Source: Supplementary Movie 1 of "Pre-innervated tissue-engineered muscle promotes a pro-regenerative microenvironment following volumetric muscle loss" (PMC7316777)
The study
The authors build tissue-engineered muscle by growing spinal motor neurons together with skeletal muscle cells on aligned nanofibre sheets. They study the cells in culture, then implant the sheets in a rat model of severe muscle loss.

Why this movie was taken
It belongs to the first step, in which the co-culture was set up and monitored on a plain tissue culture petri dish before moving to nanofibre sheets. Mouse C2C12 myoblasts were first differentiated into myotubes, then motor neurons from the spinal cord of embryonic day 16 rats were added. The large dark region is an aggregate of motor neurons; myotubes (myofibres) are also in the field. Single panel, greyscale, apparently transmitted light; no fluorescent marker is described. There are 211 frames; frame interval, total duration, culture age and scale are not given, and no clock or scale bar is visible in the frames seen. The whole field sits in a different position in the last frame than in the first, so shifts of the view should be separated from changes in the cells.

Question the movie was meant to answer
What do the myotubes and the motor neuron aggregate look like in this co-culture, and what, if anything, changes over time, and where?

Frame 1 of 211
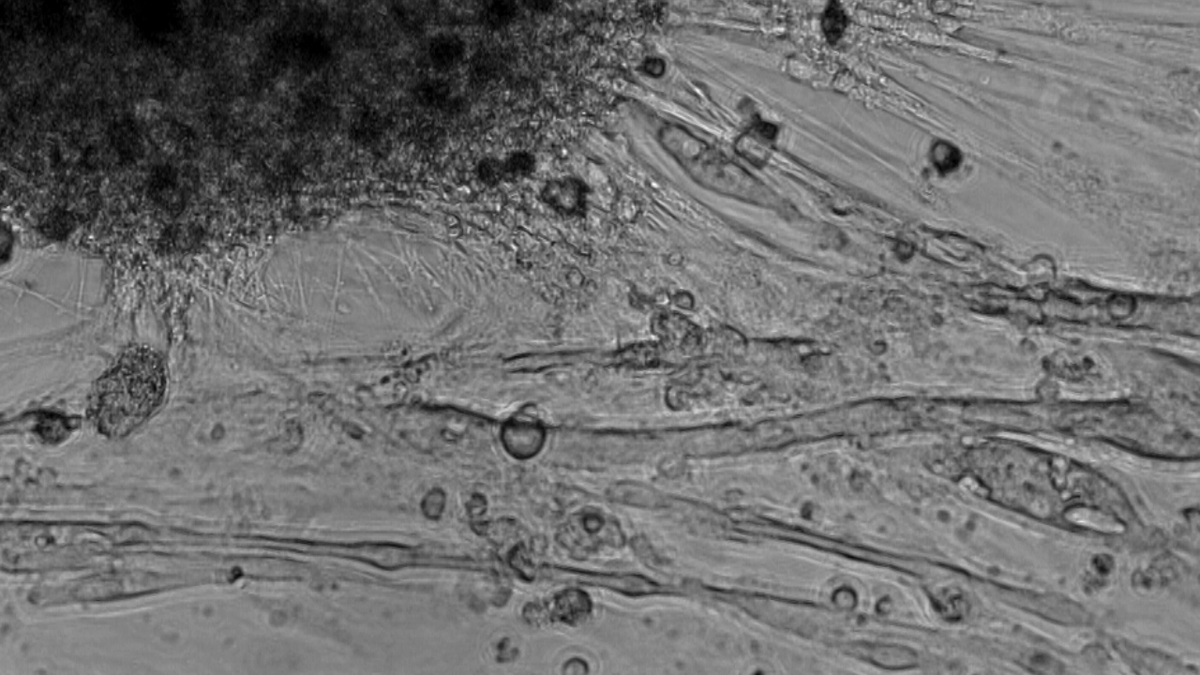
This co-culture rebuilds the two halves of a motor unit: rat spinal motor neurons and mouse C2C12 myotubes, which form when myoblasts fuse into long multinucleated cells. At a working neuromuscular junction, the axon terminal releases acetylcholine, nicotinic receptors depolarise the muscle membrane, and calcium released from the sarcoplasmic reticulum makes the sarcomeres shorten. The movie can test whether anything here moves, and where, but transmitted light shows neither synapses nor calcium, and C2C12 myotubes can also twitch without nerve input.

The muscle is already differentiated: long, smooth-edged myotubes run roughly parallel below and beside the aggregate, some tapering or lying side by side. The motor neurons have clustered into a mass thick enough to block the light, as embryonic neurons often do when they adhere to each other more strongly than to plastic. Fine straight processes, probably neurites, fan from its margin across the bare dish and toward the myotubes, though non-neuronal cells from the spinal cord may contribute. A granular stalk links the aggregate to a compact oval body, perhaps a smaller cell cluster or a rounded-up cell, close to the muscle layer. Scattered round bodies are probably dead or detached cells. Contact looks plausible; innervation and contraction cannot be judged from one still frame.

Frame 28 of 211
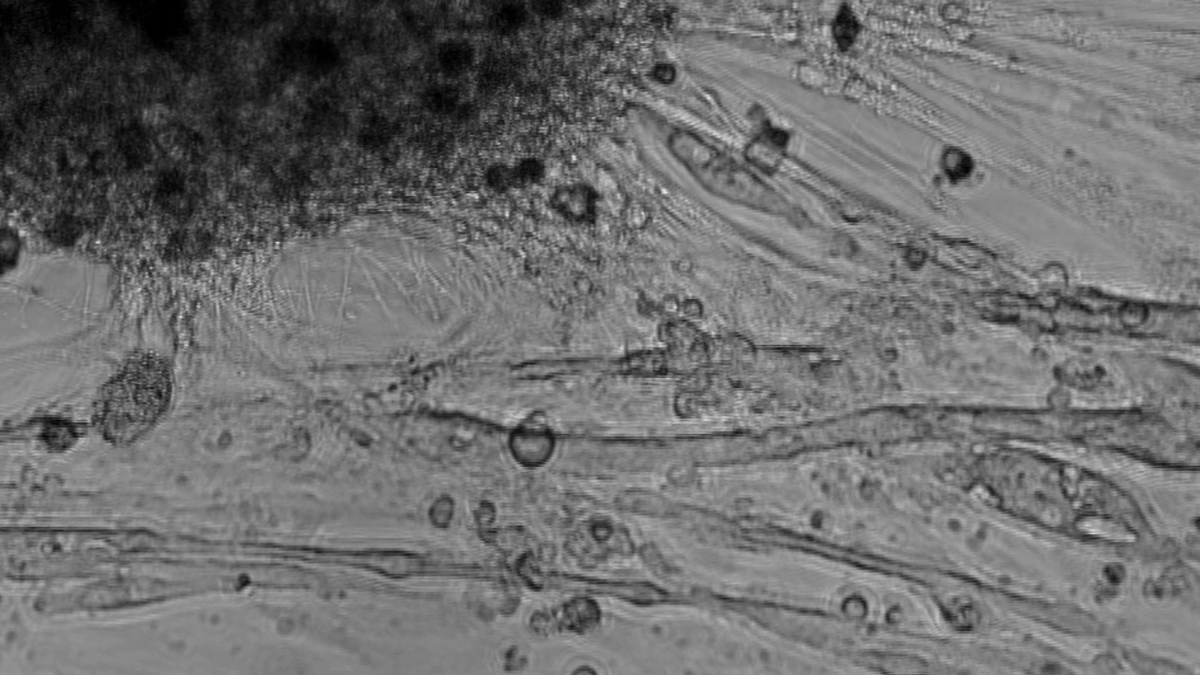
A thin myotube just below the motor neuron aggregate contracts once early in this interval, then relaxes and rests. Between frames 5 and 6 its attached round bodies jump along the fibre, away from the stalk side. They stay displaced until about frame 12, recoil over the next few frames and are almost back by frame 17. The oval body, the lower stalk and the nearby aggregate margin move the same way at the same moment but by less, so the fibre appears mechanically tied to neuron-rich tissue and tugs on it.

Abrupt onset, a short hold and full recoil fit sarcomeres shortening while calcium is high and lengthening as the sarcoplasmic reticulum takes it back; cell crawling would neither start so suddenly nor reset. The thicker myotube, the vacuole-rich cell and the muscle farther away show only a smooth shift of the whole view. The processes neither grow nor retract visibly. At least one fibre is therefore contractile from the start, but nerve drive and the myotube's own excitability would look the same.

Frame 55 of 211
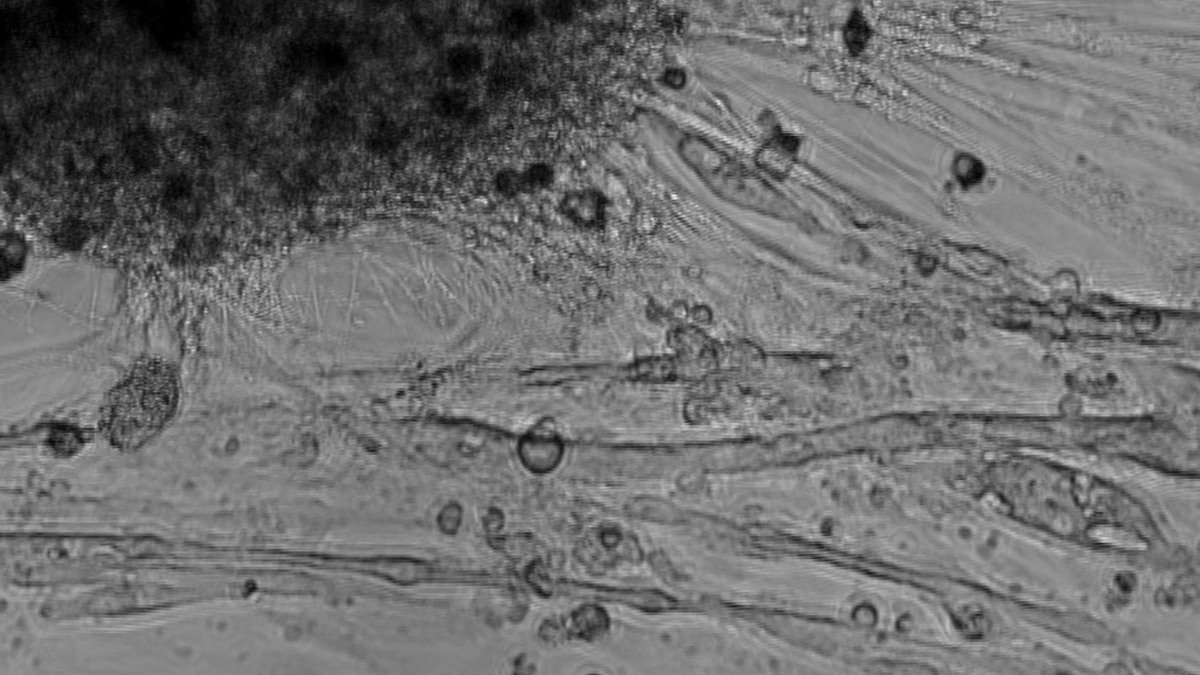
The thin myotube beneath the motor neuron aggregate stays at rest throughout this interval, after its earlier contraction. The round bodies on it keep their arrangement and spacing, and a tug like the first one would have displaced them clearly. Oval body, stalk, aggregate margin and thicker myotube also move only with a smooth pan and slight enlargement of the view, which ignores cell type and so does not come from muscle force.

The fibre therefore holds its resting length for much longer than the contraction lasted. Its sarcomeres are probably not being activated, with calcium kept low by the sarcoplasmic reticulum, and its ends remain anchored. Rest in a fibre already seen to contract means activation is intermittent; whether the motor neurons fall silent or the myotube's own excitability pauses cannot be seen. Neighbouring myotubes have not moved at all, so they may be immature, uninnervated or simply inactive. The stalk and neurite-like processes show no resolvable outgrowth or retraction, and the vacuole-rich cell no clear swelling or collapse.

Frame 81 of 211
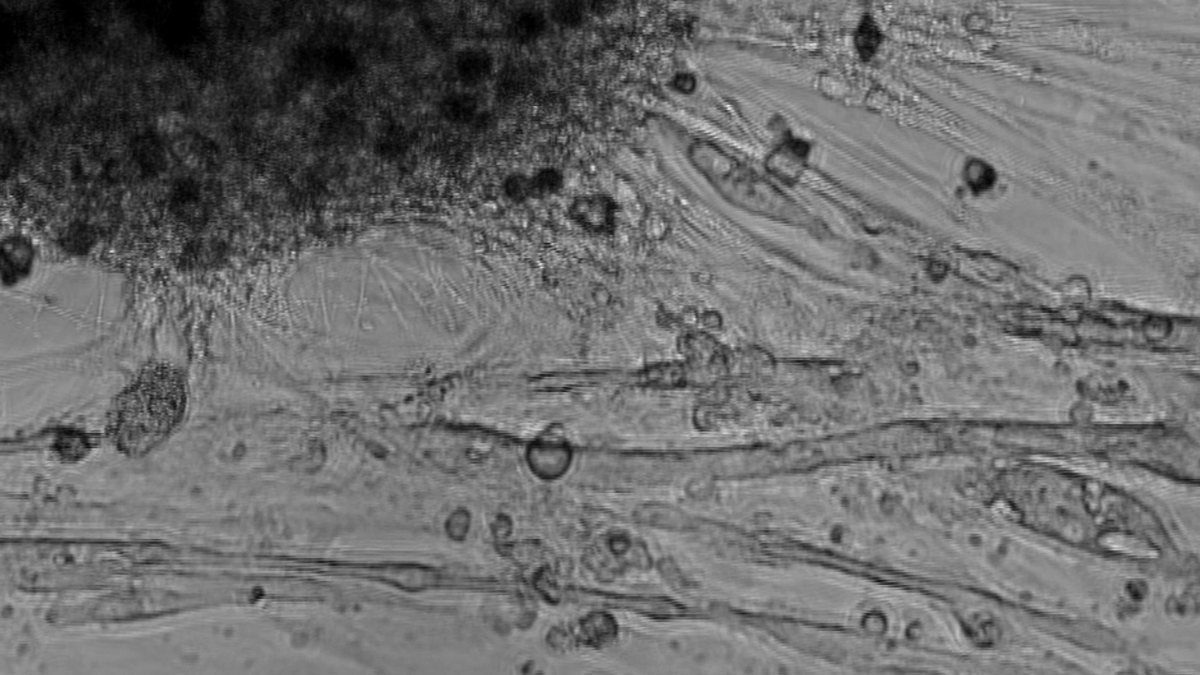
The thin myotube beneath the motor neuron aggregate contracts again, holds the contraction and relaxes. Its round bodies jump away from the stalk side between frames 59 and 60, move further in smaller steps to frame 64, stay displaced to about 68 and fall back mostly by 71, with a slow tail to about 80. The bodies deform and a bright gap opens beside them. This is one sustained contraction, with no return to rest in the middle, and it is larger than the first.

The strongest shortening lies between the round bodies and the fibre's far end, a stretch that loses roughly 5–8% of its length. Tissue on the stalk side is pulled toward it: the oval body, stalk and nearby aggregate margin shift in step, the margin least. The thicker myotube and vacuole-rich cell do not join in. Stepwise build-up and a plateau fit repeated calcium release keeping the sarcomeres active, followed by reuptake and elastic recoil. The pull on the aggregate shows mechanical coupling; it does not show that the neurons triggered the contraction.

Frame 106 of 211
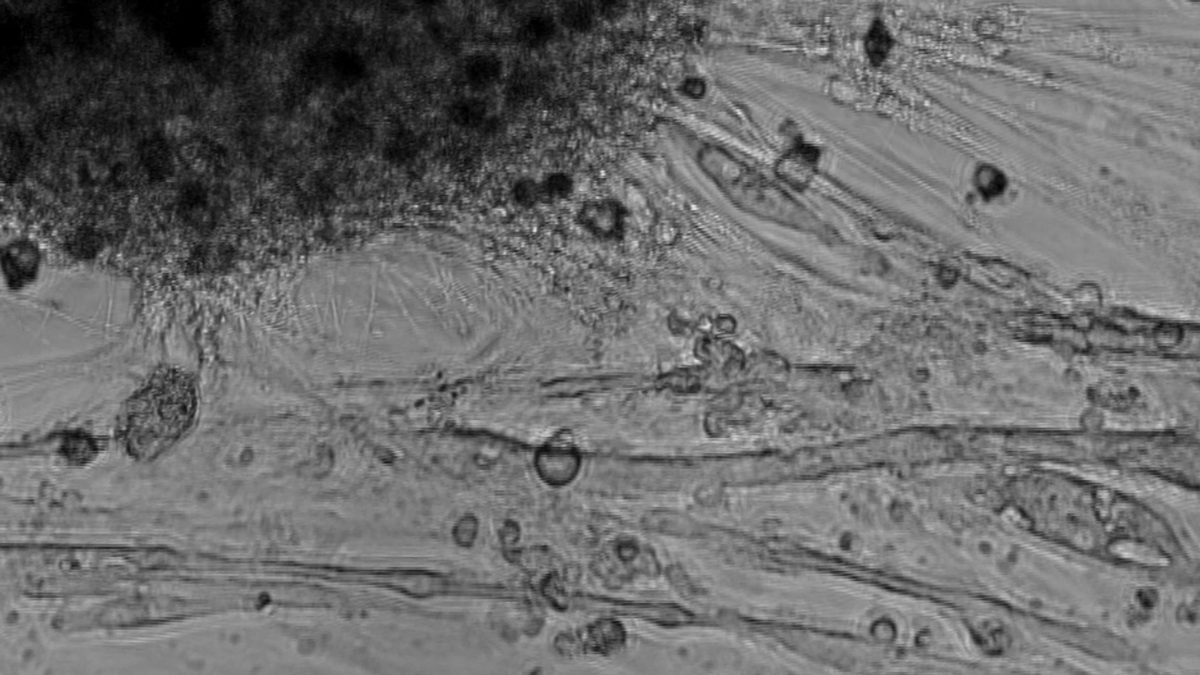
The thin myotube beneath the motor neuron aggregate rests after its last recoil, then contracts again near the end of the interval. Its round bodies return the last small distance in the first few frames and stay put until about frame 102. They then shift away from the stalk side in two steps, at frames 103 and 105, and are close to full displacement in the current frame, with the bright gap open again. Relaxation has not yet been seen.

Recurrence at the same site, in the same direction and from the same resting position supports sarcomere shortening in an anchored fibre over detachment of debris. The two-step rise suggests calcium, or the recruitment of sarcomeres, builds up quickly but not all at once. The oval body, stalk and adjacent aggregate margin are again tugged in step and by less, while the thicker myotube and vacuole-rich cell stay still. Force therefore spreads through attached tissue without visible recruitment of neighbouring muscle. Motor neuron firing or the myotube's own pacemaking could each produce this pattern.

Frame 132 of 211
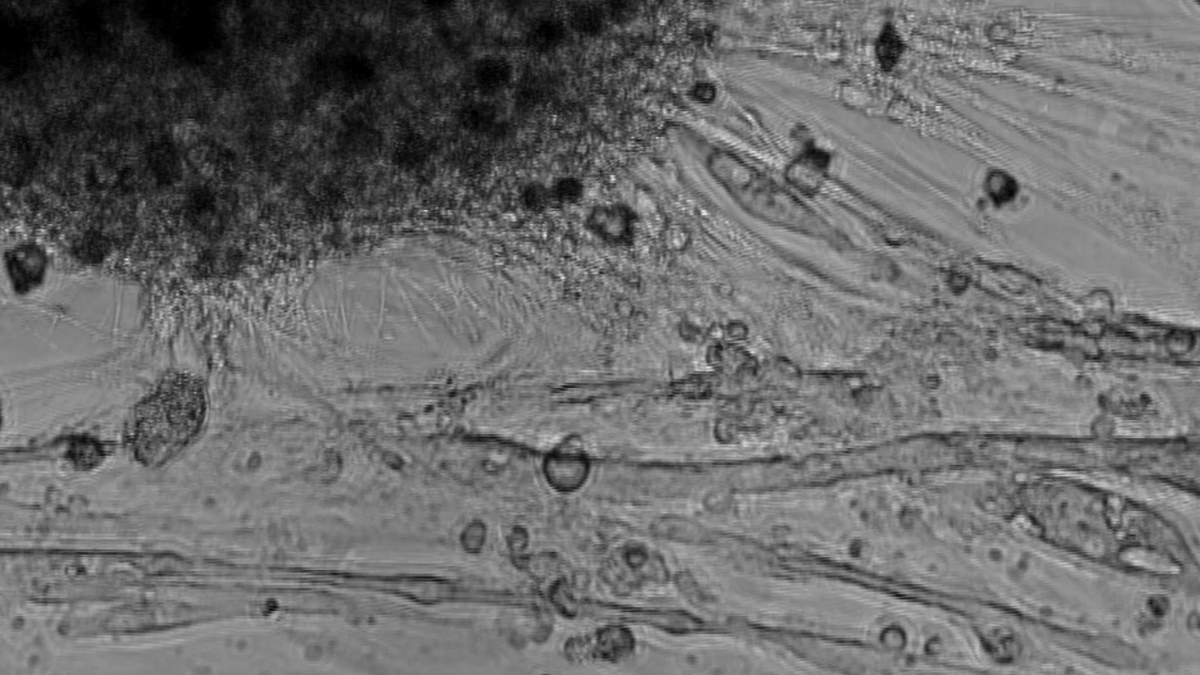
The thin myotube beneath the motor neuron aggregate now contracts in a rapid series, its busiest period so far. It holds the contraction already under way to about frame 111 and relaxes almost completely by 115. It shortens again from 116–118 to 124, relaxes only partway at 125–126, and shortens a third time from 127. In the current frame its round bodies are near their furthest displacement in this series, with the dark body at their base pulled out of its compact outline.

Incomplete relaxation between the last two contractions resembles partial summation: the next activation arrives before calcium has been fully cleared and the fibre has lengthened, so tension builds from a raised starting point. The gaps between contractions have shortened sharply, so the drive has become more frequent or the fibre more excitable. A burst of motor neuron firing would fit, and so would clustered spontaneous activity. The oval body, stalk and nearby aggregate margin follow each tug, while the thicker myotube and vacuole-rich cell remain still.

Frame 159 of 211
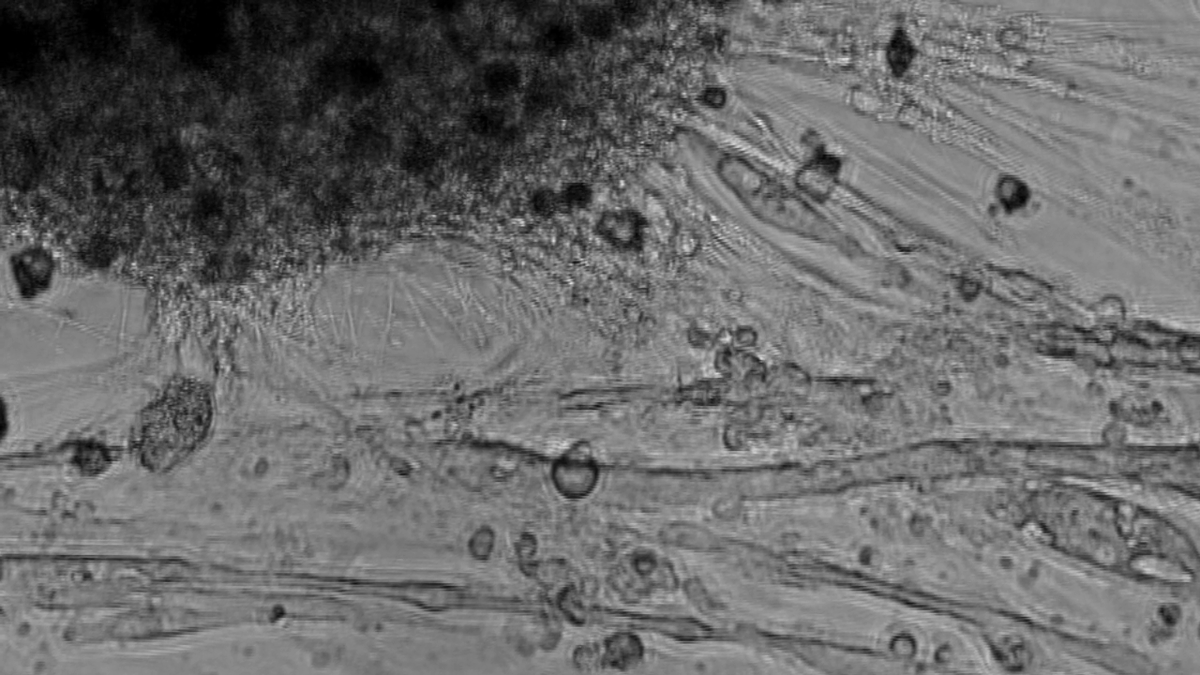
The thin myotube beneath the motor neuron aggregate ends its rapid series, rests, then contracts again. Its round bodies fall back mostly by frame 136–137 and creep to their resting position by about 143. They stay there, with no detectable tug, until the fibre shortens from frame 154. The pull builds in steps and is almost complete in the current frame, where the dark base is stretched and the bright gap is open; recovery is not yet seen.

Fast recoil followed by a slow tail fits calcium being pumped back into the sarcoplasmic reticulum while the fibre and its attached tissue settle elastically. Return to the same resting place, even after closely spaced contractions, argues against progressive detachment. Activity thus switches between clustered and isolated contractions without any visible change in the aggregate that would announce it. The oval body, stalk and nearby margin are tugged along in step, while the thicker myotube and vacuole-rich cell show no contraction. Nerve-driven and self-generated activity remain indistinguishable without blocking acetylcholine receptors or recording the neurons.

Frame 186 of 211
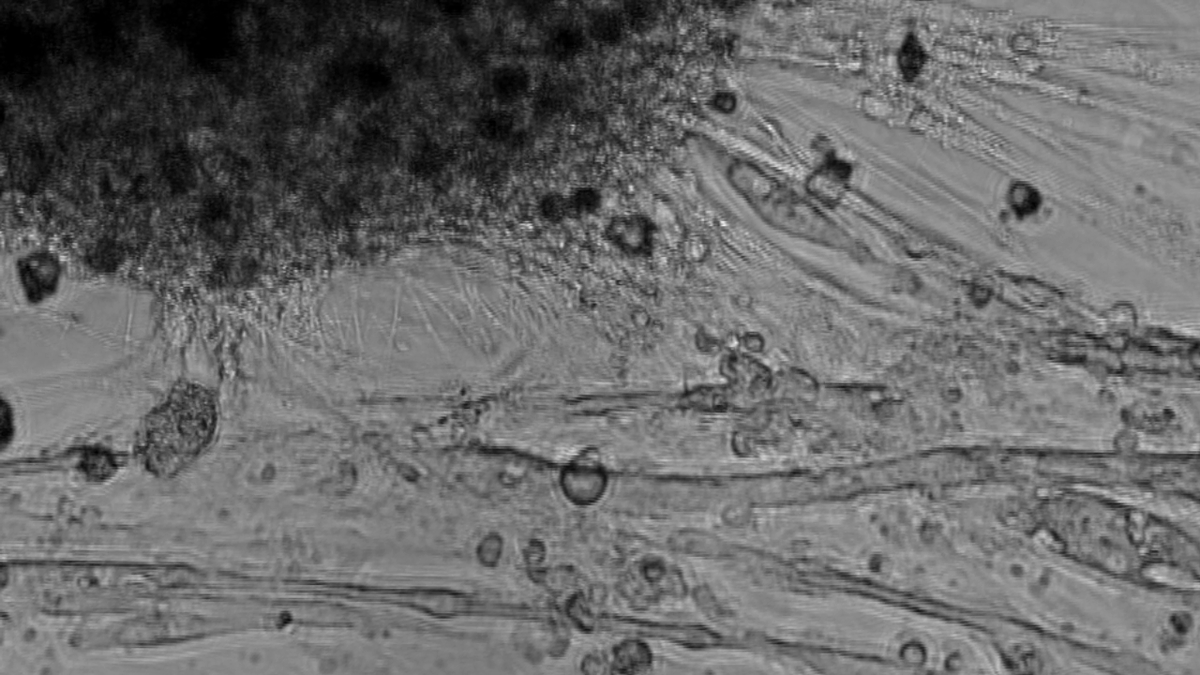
The thin myotube beneath the motor neuron aggregate relaxes, rests, then contracts once more and is partway through relaxing in the current frame. Its round bodies hold their displacement briefly after the previous frame, recoil by about frame 165 and rest to 178. They then jump away from the stalk side between frames 178 and 179 and stay displaced to 185. In the current frame they have come back about halfway.

The abrupt onset, hold of several frames and quick recoil repeat the earlier contractions, as expected if calcium is released and then pumped back into the sarcoplasmic reticulum of the same anchored fibre. Its timing is irregular: onsets seen since the start are separated by gaps ranging from about 11 to 54 frames. A steady pacemaker is therefore unlikely to be acting alone; bursts of motor neuron activity or variable myotube excitability could give such spacing. The oval body, stalk and nearby aggregate margin are again tugged in step, while the thicker myotube and vacuole-rich cell remain still.

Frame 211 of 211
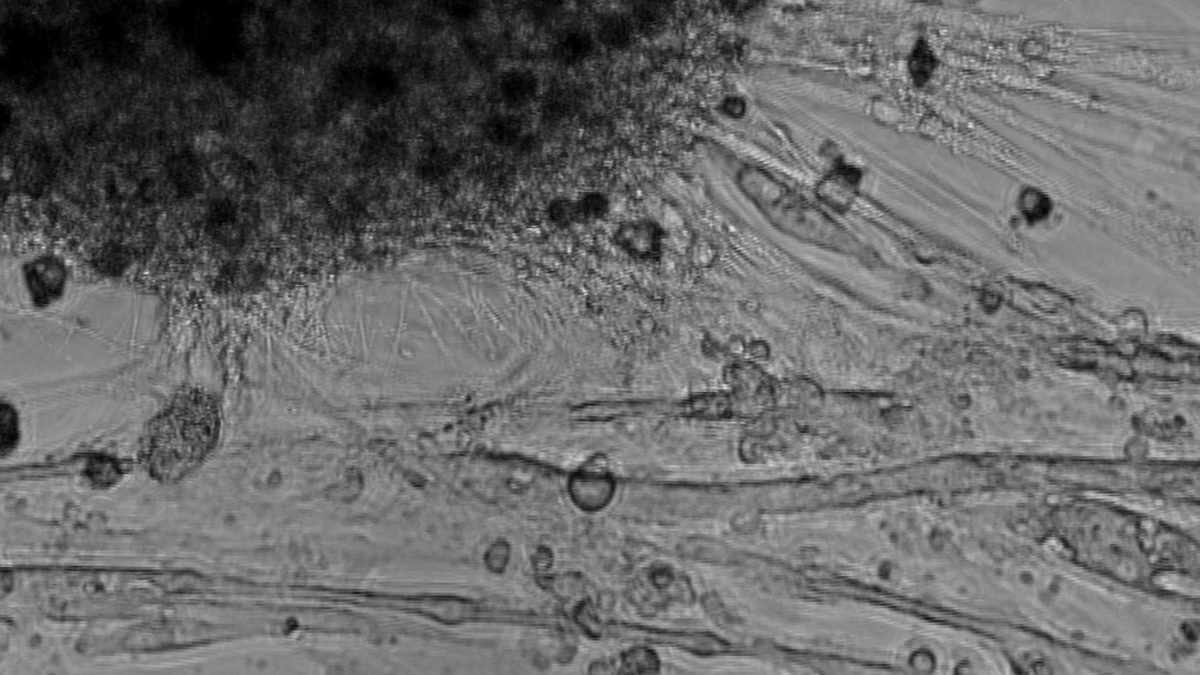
The thin myotube beneath the motor neuron aggregate finishes relaxing in the first few frames and then rests to the end. Its round bodies return to their usual place by about frame 190 and afterwards move only with the view; neither they nor the oval body is tugged in the final frame. The stalk, aggregate margin, thicker myotube and neurites likewise show no local movement, and no process visibly grows or retracts.

The fibre is again at its resting length, so its contractile apparatus remains anchored and reversible after repeated use. This quiet stretch resembles earlier pauses and need not mean fatigue or loss of nerve input.

Overall, one fibre contracts and recovers seven times at irregular intervals and pulls on the neuron-rich tissue attached to it, so excitation–contraction machinery is probably working there. In a related co-culture of human myotubes with rat spinal cord, blocking acetylcholine receptors stopped the contractions [PMC7599749]. That test would be needed here, because C2C12 myotubes can also contract spontaneously [PMC6555731].

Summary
This co-culture brings together the two halves of a motor unit. Motor neurons can release acetylcholine onto myotubes, whose sarcomeres shorten when calcium leaves the sarcoplasmic reticulum; that pathway is known from other work and is not visible here. At frame 1 the muscle is already differentiated into long myotubes, and the neurons form a dense aggregate with a stalk and a fan of probable neurites. One thin myotube just below the aggregate probably contracts seven times, starting near frames 6, 60, 103, 116, 127, 154 and 179. Each contraction begins abruptly, is held for several frames and relaxes. The largest is at 60–70; those from 103 to 135 come close together, and relaxation between the last two is incomplete. The fibre rests for long periods between, and from about 190 to the end. The oval body, stalk and nearby aggregate margin are tugged in step. Muscle elsewhere moves only with a smooth pan and slight enlargement of the view.

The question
The movie answers this partly. The motor neuron aggregate is a thick, light-blocking mass with neurite-like processes reaching toward roughly parallel, smooth-edged myotubes. No growth or retraction is resolvable through frame 211. The local change is repeated contraction of one thin myotube beneath the aggregate, seen best by comparing frames 58 and 64. The round bodies on it move most, and the stretch between them and the fibre's far end shortens by roughly 5–8% in the largest event. Movement fades toward the aggregate, whose margin near the stalk shifts about a quarter as far as the round bodies. The thicker myotube and distant fibres do not contract visibly. Without a frame interval the real rate is unknown. Innervation is not shown: nerve-driven and spontaneous contraction would look alike.

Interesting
1. The thin myotube's contractions pull on the stalk, oval body and aggregate margin without delay at this sampling. The neurons are thus probably tethered to working muscle and stretched by it. I am confident of the coupled movement but not of what carries the force: neurites, non-neuronal cells or matrix. Cutting the stalk, or staining for neuronal and glial markers, would help.

2. Contraction timing is irregular: gaps between onsets run 54, 43, 13, 11, 27 and 25 frames. The close series with incomplete relaxation suggests bursts of drive, from motor neurons or from the myotube's own excitability. The timing is clear, the source a guess. Acetylcholine receptor block stopped contractions in a co-culture of human myotubes with rat spinal cord, where myotubes without neurons did not contract [PMC7599749]; C2C12 myotubes can contract spontaneously [PMC6555731], although robust contraction is uncommon in standard culture [PMC4650824]. The same block, with neuron-free controls, would separate the two.

3. The thin myotube contracts while the thicker one below stays still. It may be locally innervated, more excitable, more mature or less firmly attached. I am confident of the difference but not of its cause. Calcium imaging would reveal silent activation in neighbours.

